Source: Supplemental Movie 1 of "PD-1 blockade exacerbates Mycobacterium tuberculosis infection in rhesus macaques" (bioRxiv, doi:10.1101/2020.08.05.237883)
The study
The authors infect rhesus macaques with M. tuberculosis (H37Rv-mCherry), give them anti-PD-1 or an isotype control antibody from two weeks after infection, and examine disease, immune responses and T cells in lung granulomas collected at necropsy, about 15-16 weeks after infection.

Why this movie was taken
It is the example of their live imaging of granuloma explants. A freshly removed lung granuloma from animal DGRi (isotype control group) was embedded in agarose, cut into a 300-350 µm slice, stained with fluorescent antibodies and filmed by confocal microscopy at 37 °C. Blue is CD4, green is CD20 and magenta is CD11b; the paper uses dense CD11b staining to mark the macrophage-rich core, as distinct from the surrounding lymphocyte cuff. Bacteria are not shown. Single panel. The printed clock (h:mm:ss) runs from 0:00:00 to 2:04:30, about 90 s per frame over 84 frames (the methods state 10 s intervals). Scale bar 80 µm.

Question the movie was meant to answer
Where are the labelled cells in the granuloma slice, and what, if any, movement do CD4 cells show over time?

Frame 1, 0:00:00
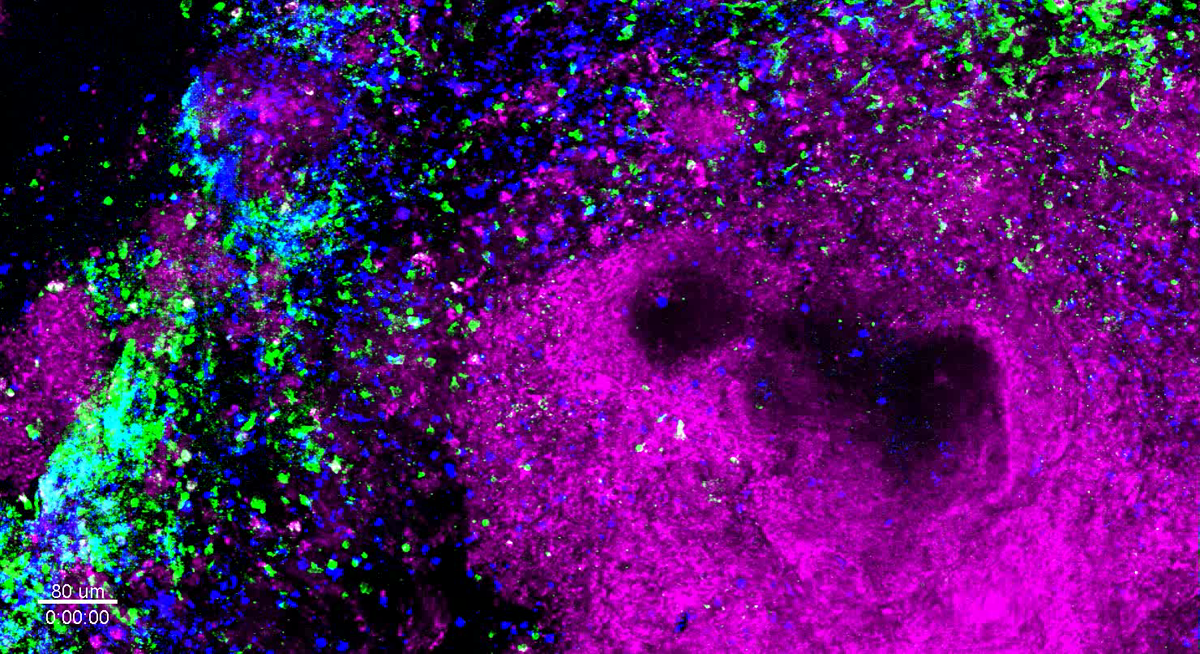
This slice holds a tuberculous granuloma, the structure in which macrophages wall off M. tuberculosis while lymphocytes gather around them. CD4 T cells generally help by recognising antigen on infected macrophages and delivering signals such as IFN-γ at close range, so their ability to reach the core matters. PD-1 restrains activated T cells; this animal received isotype antibody, so that brake was not blocked. The movie will test whether CD4 cells travel, and whether any enter the core.

At the start, the tissue is sharply zoned. Myeloid cells form a dense, nearly continuous CD11b-positive core, with smaller CD11b-rich patches outside it. The core encloses label-poor hollows, possibly necrotic material or lost tissue; CD11b alone cannot distinguish these. CD4 and CD20 cells crowd the surrounding cuff as mostly separate, rounded or irregular bodies, and only scattered CD4 cells lie within the core or over its hollows. B cells concentrate in parts of the outer cuff, where hazy CD4-CD20 overlap probably reflects tightly packed or superimposed cells, or antibody trapped at the tissue edge, rather than double-positive cells. A few CD4 and CD20 cells lie beyond that edge, perhaps shed during slicing. Motility cannot be judged from one frame, and sparse core labelling may partly reflect poor antibody penetration.

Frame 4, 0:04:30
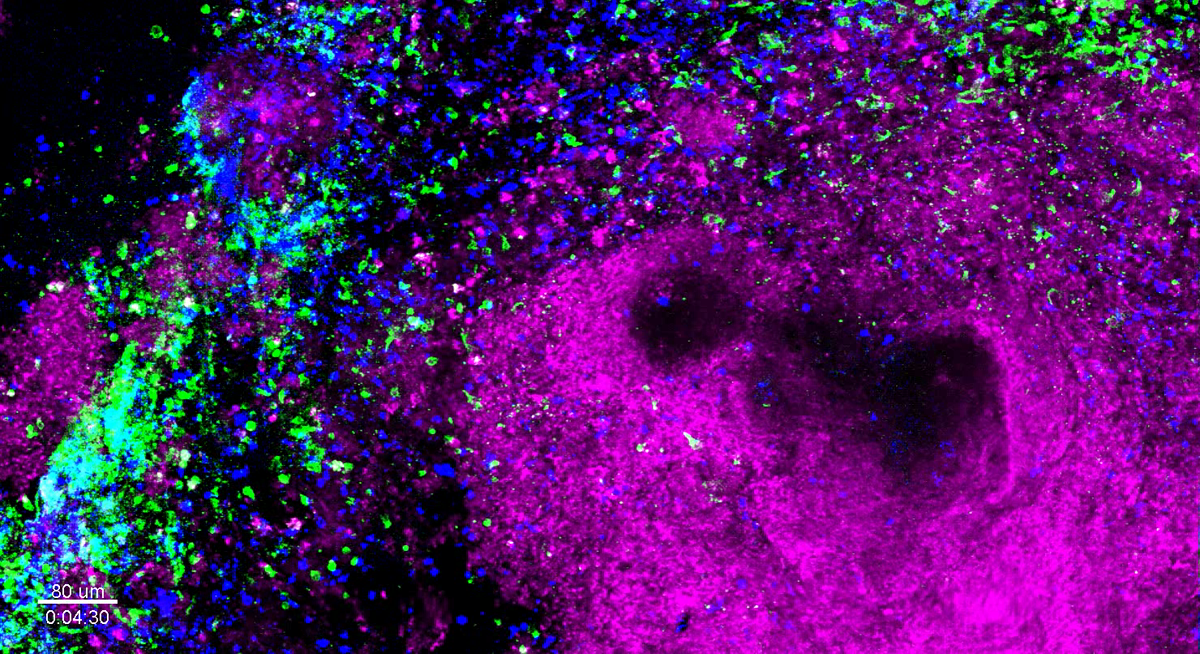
The slice is alive, and some cells are already crawling while the tissue around them holds still. The CD11b core, its hollows and the large CD4-CD20 aggregates keep their outlines, so local cell changes are not simply whole-slice drift. In the cuff, several CD20-positive cells change between rounded and stretched or bent shapes and shift by roughly a cell width, as expected if actin-driven protrusions are pulling them through gaps between neighbours. Within the core, a bright cell carrying CD20 signal lengthens and moves roughly 15-20 µm. It could be a B cell overlying CD11b-rich tissue, or a myeloid cell that has taken up antibody.

CD4 cells are harder to follow in the crowded cuff, where most still cover their starting places. Over the larger hollow, where they are sparse, one CD4 cell crawls about 35 µm toward the hollow's rim (roughly 8 µm/min) and another shifts about 15 µm, while a third beside them stays put. CD4 cells can therefore migrate in this slice, and stillness is a property of some cells and not of all. None can be seen crossing from cuff into core, and four and a half minutes is too short to call the still ones confined; they may be pausing or held by contacts with neighbours.

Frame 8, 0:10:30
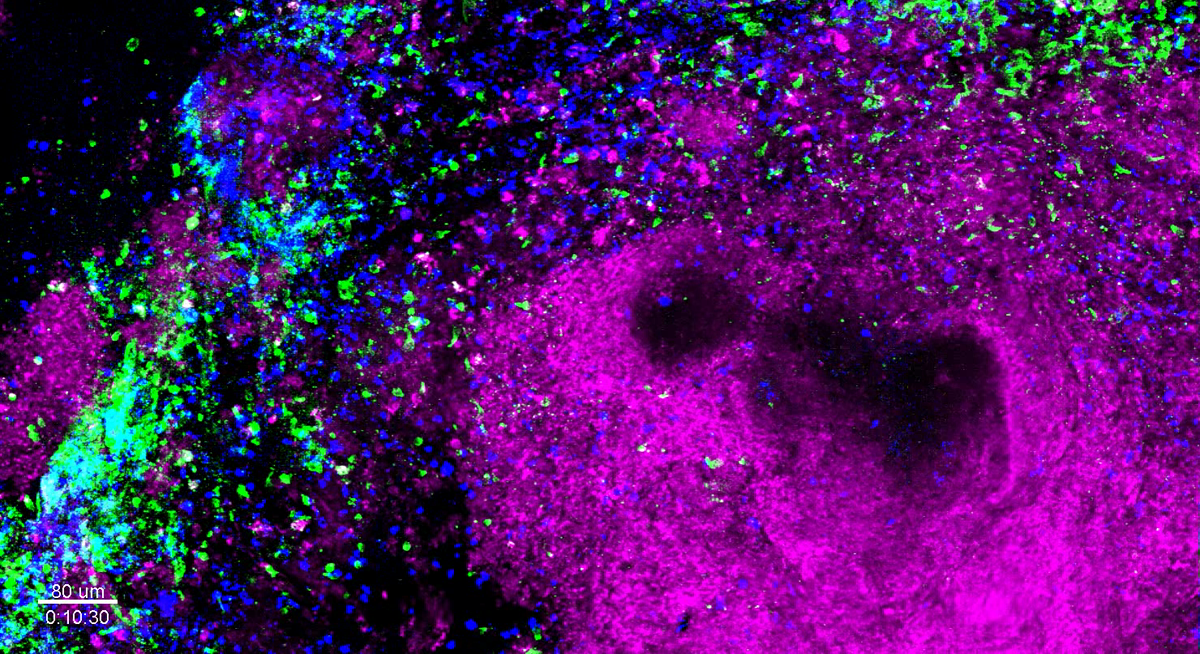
CD20-positive cells keep crawling through a tissue framework that stays in place, with a stop-and-reshape rhythm typical of amoeboid lymphocytes. In the cuff, stretched or branched CD20 cells round up while others elongate, so front protrusion and rear contraction probably alternate as they squeeze between neighbours. Several rearrange around a brighter, mixed-label cell that hardly moves; this may be a brief contact, but overlap in depth would look the same.

Inside the core, the bright CD20-bearing cell advances about 25-30 µm in 6 minutes, alternately compact and drawn out, and ends beside other labelled cells. Roughly 4-5 µm/min suggests active migration, and shows that dense myeloid tissue is passable for at least one cell, whatever its identity.

CD4 cells are split between still and moving ones. Most in the cuff shift or change outline only slightly, and one over the smaller hollow stays put. Nearby, another CD4 cell crawls about 30 µm through CD11b-positive tissue toward the rim of the same hollow, at roughly 5 µm/min, which is as fast as the CD20 cell. I still see no CD4 cell crossing from cuff to core, though crowding limits tracking.

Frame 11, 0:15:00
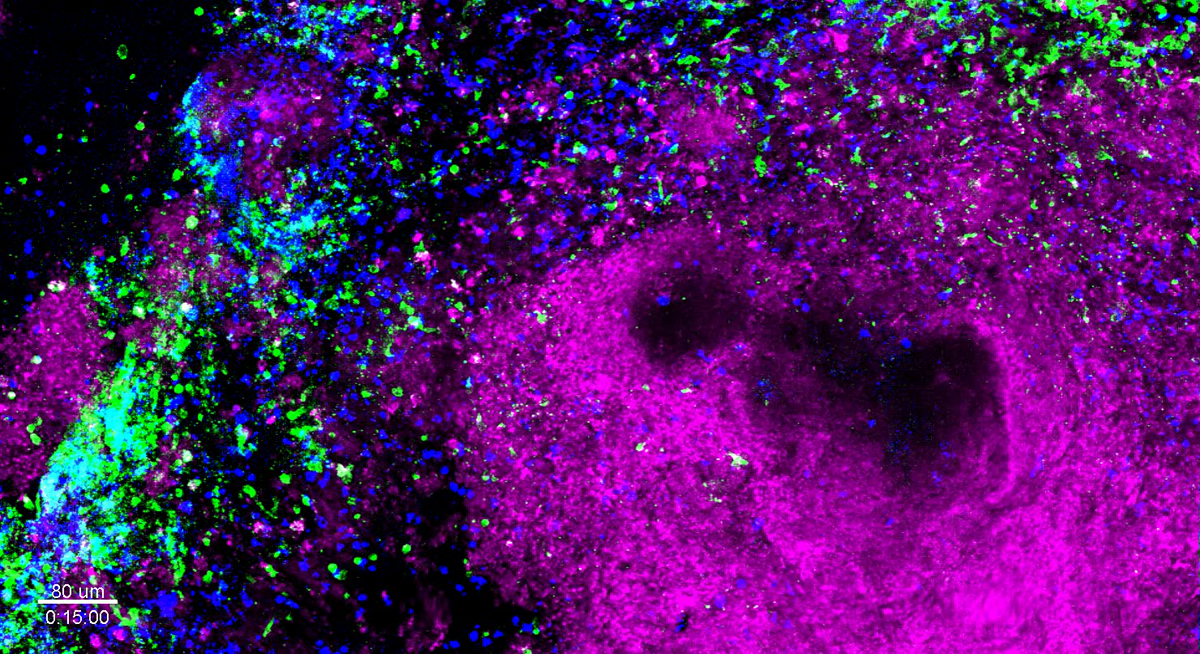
CD20-positive cells now provide a second sign that the macrophage core is passable. One CD20-bearing cell, already just inside the core's margin, moves deeper among the CD11b cells in small, same-direction steps, covering about 20 µm in 4.5 minutes. The bright cell farther in also advances, by roughly 25 µm. Speeds of about 4-6 µm/min, while the hollows and core edge stay put, fit amoeboid crawling better than tissue drift, though sliding over the core's cut surface is possible.

In the cuff, CD20 cells keep stretching and rounding beside the stationary mixed-label cell, and one extends a long process away from it. Others shift position around a CD11b-bright cell. These are probably brief scanning contacts.

Most cuff CD4 cells barely move, about three quarters still covering the spot they held 4.5 minutes ago, and the one over the smaller hollow stays put. In the cuff above the core, only about a third of CD20 cells do so. Where CD4 cells sit inside the core the difference is smaller: one crawls nearly 20 µm in 3 minutes along the lower rim of the smaller hollow. Poor tissue health is thus an unlikely reason for the still CD4 cells; adhesion or antigen-driven stopping could hold them, but neither is shown.

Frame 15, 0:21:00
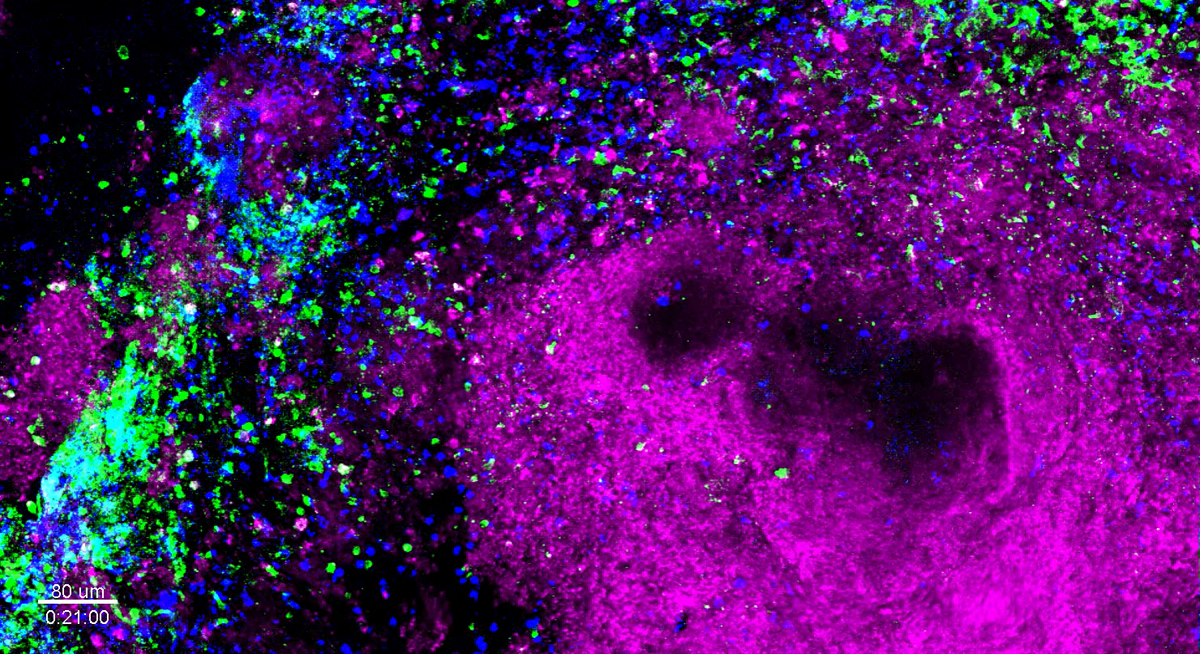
The CD20-bearing cell deep in the core is now migrating persistently. It continues in much the same direction, covering about 45-50 µm in 6 minutes (roughly 8 µm/min, faster than before), and changes from an irregular, drawn-out body to a compact one. The hollows and core margin stay fixed, so the cell itself is probably crawling among CD11b cells or over their cut surface. The cell nearer the margin also goes deeper, by about 30 µm. Two sustained tracks make chance jostling unlikely, but what guides them is unknown.

In the cuff, CD20 cells retract long processes and send out new ones around the mixed-label cell, which still hardly moves. Their repeated reshaping beside it fits brief contacts or crowding, with no proof of signalling.

Most cuff CD4 cells again hold position, as does the one over the smaller hollow, and I see none enter the core. Their contrast with CD20 cells depends on place. It is strong in the cuff above the core, where few CD20 cells stay put, but weak in the CD20-rich cuff beside the core, where about two thirds of CD20 cells also stay. CD4 cells inside the core are freer: one crawls about 35 µm to the larger hollow's upper edge in 4.5 minutes (roughly 8 µm/min), then stops.

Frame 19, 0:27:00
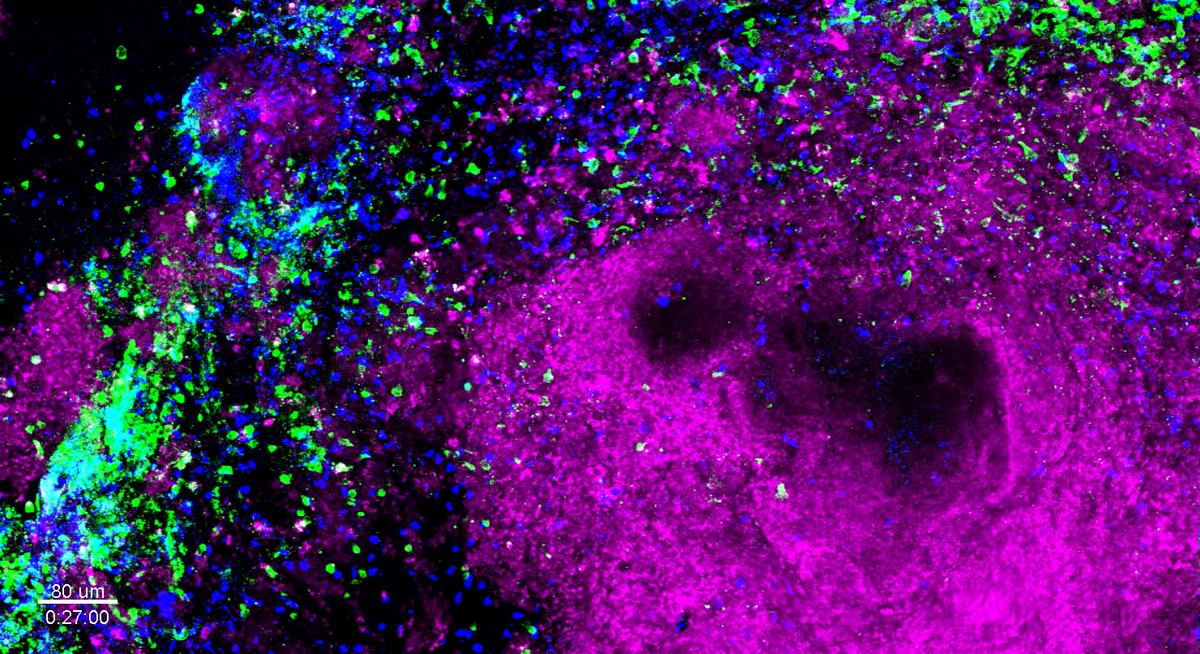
The deep CD20-bearing cell is switching from sustained travel to a slower phase, so its run was not a steady pull in one direction. It makes a near right-angle turn and covers only about 15-20 µm in 6 minutes (roughly 3 µm/min), ending as a ragged, more mixed-label body. It may be slowed by dense packing or contact with a CD11b-bearing neighbour; overlap in depth would also add mixed signal. The track nearer the core margin still advances, by about 25-30 µm. That two cells in one core change pace independently argues further against slice drift.

In the cuff, CD20 cells regroup around the stationary mixed-label cell, and one then stretches to a point just above it. Another goes from compact to bent and branched, a cycle of probing and contraction.

Most traceable CD4 cells, including large ones in the cuff and the one over the smaller hollow, stay within about a cell width. Between the two hollows, one CD4 cell creeps about 15-20 µm until it lies against another CD4 cell, a slow approach that could end in contact or merely in overlap. I see no CD4 entry into the core from the cuff; what restrains the still cells remains untested.

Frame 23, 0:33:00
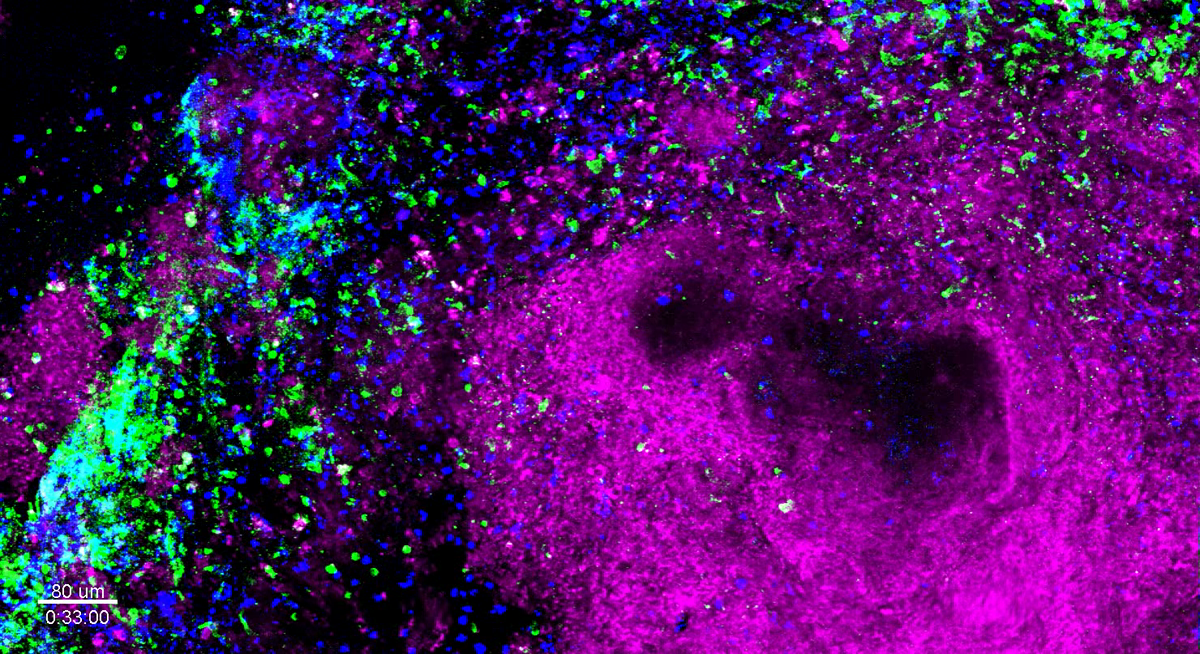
CD4 cells can migrate fast inside the core, which ends any simple picture of arrested CD4 cells. One comes in through the less dense CD11b tissue above the hollows and sweeps along the rim of the smaller hollow, covering about 55 µm in 4.5 minutes (roughly 12 µm/min). The cuff-core border is indistinct there, so I cannot say that it came from the cuff. It passes near the CD4 cell that has sat motionless over that hollow, so the two differ in behaviour and not in access.

CD20 cells also travel. A thin CD20 cell slips from the cuff across the core's sharp upper edge and goes about 35-40 µm in 4.5 minutes, the clearest crossing so far. The cell that entered earlier near the margin continues deeper by about 30 µm, while the deep one makes only 15-20 µm of net progress. The core edge and hollows stay fixed. In the lower cuff, CD20 cells throw out and withdraw processes around the stationary mixed-label cell.

Most cuff CD4 cells move less than a cell width. One large stationary cuff cell carries both CD4 and CD11b signal. Because macaque macrophages can express CD4, some large, still cells I grouped with CD4 cells may be myeloid, so they are weak evidence for arrested T cells.

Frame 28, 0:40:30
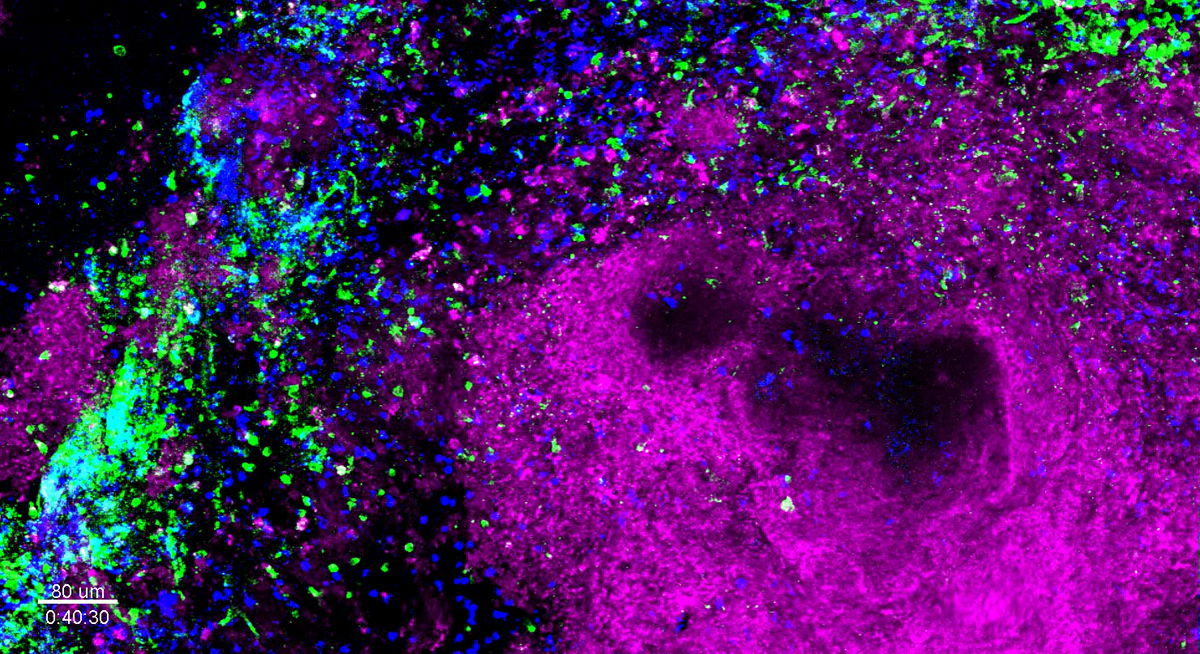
CD4 cells around the smaller hollow keep moving. The fast CD4 cell rounds the end of that hollow, covering about 50 µm in 3 minutes (roughly 17 µm/min), and enters the space between the hollows. Another emerges beside the hollow and crawls about 30 µm in 4.5 minutes until it lies by the CD4 cell that had not moved since the start. That cell now loses its round shape and stretches, as if waking from arrest or responding to its neighbour; the movie cannot tell which.

The thin CD20 cell that crossed the core's upper edge runs a further 50 µm past the same hollow and rounds up, while the one nearer the left margin goes about 40 µm deeper. The bright deep cell makes almost no net progress, though it changes outline. Pauses and runs therefore coexist in one core.

In the cuff, CD20 cells probe without advancing far. Beside the CD4-CD20 aggregate, one draws out into a thin, hooked shape tens of micrometres long and holds it for several minutes, as if its front has found a path while the rear stays attached. Two mixed-label cells remain in place as CD20 cells reshape around them. Most cuff CD4 cells hold position, and I see none cross from cuff to core.

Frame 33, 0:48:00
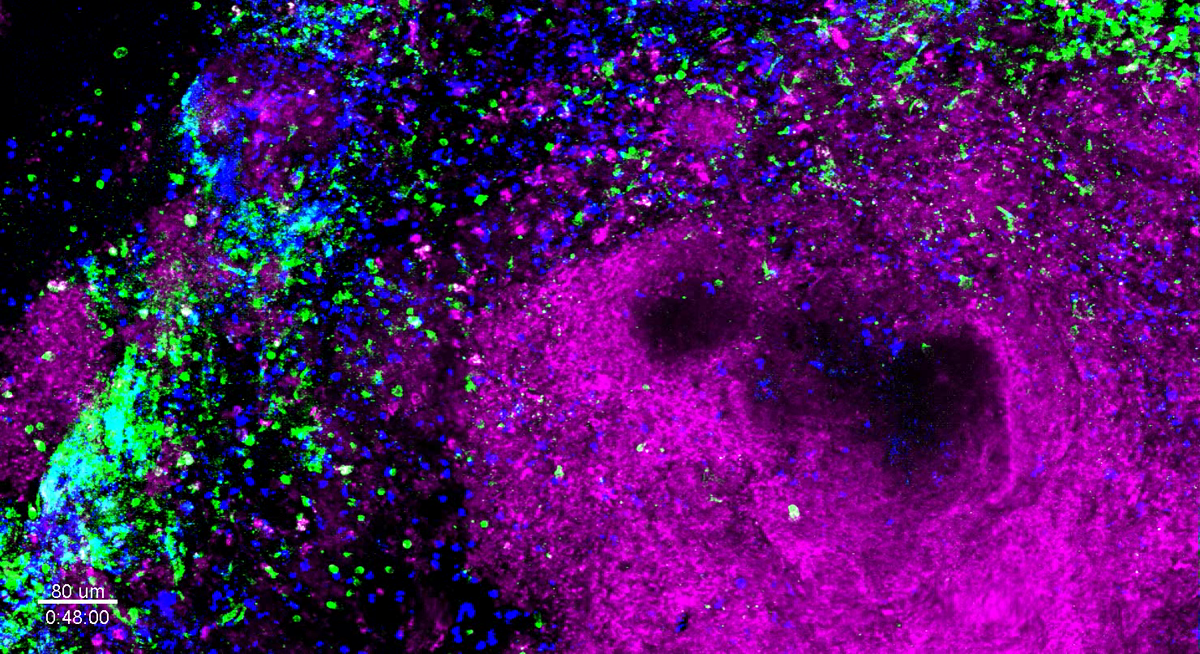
A long-still CD4 cell has started to migrate, so CD4 arrest here is reversible. After more than 40 minutes in one place over the smaller hollow, it stretches, rounds a neighbouring CD4 cell and moves about 40 µm by 0:48. Its previous stillness was therefore a pause and not death or a fixed myeloid identity. Over the larger hollow, a large CD4 body moves about 100 µm in 6 minutes (roughly 16 µm/min), faster than any CD20 cell so far, and stops at the hollow's edge. Its size and brightness make one continuous cell likely, though 90 s gaps leave a small chance of a swap.

In the cuff, a CD20 cell beside the stationary mixed-label cell nearer the core stretches, branches, then crawls roughly 40-50 µm farther into the cuff (about 6 µm/min) and rounds up. This fits a brief encounter followed by release, although the contact itself is unproven. The long hooked cell by the CD4-CD20 aggregate shortens and loses its shape.

In the core, the bright CD20-bearing cell shifts only about 10 µm, so its stall continues. Another stretched CD20 cell comes into view at the core's upper margin and lingers; it may have crawled there or risen into focus. Most cuff CD4 cells hold position, and I see no cuff-to-core crossing.

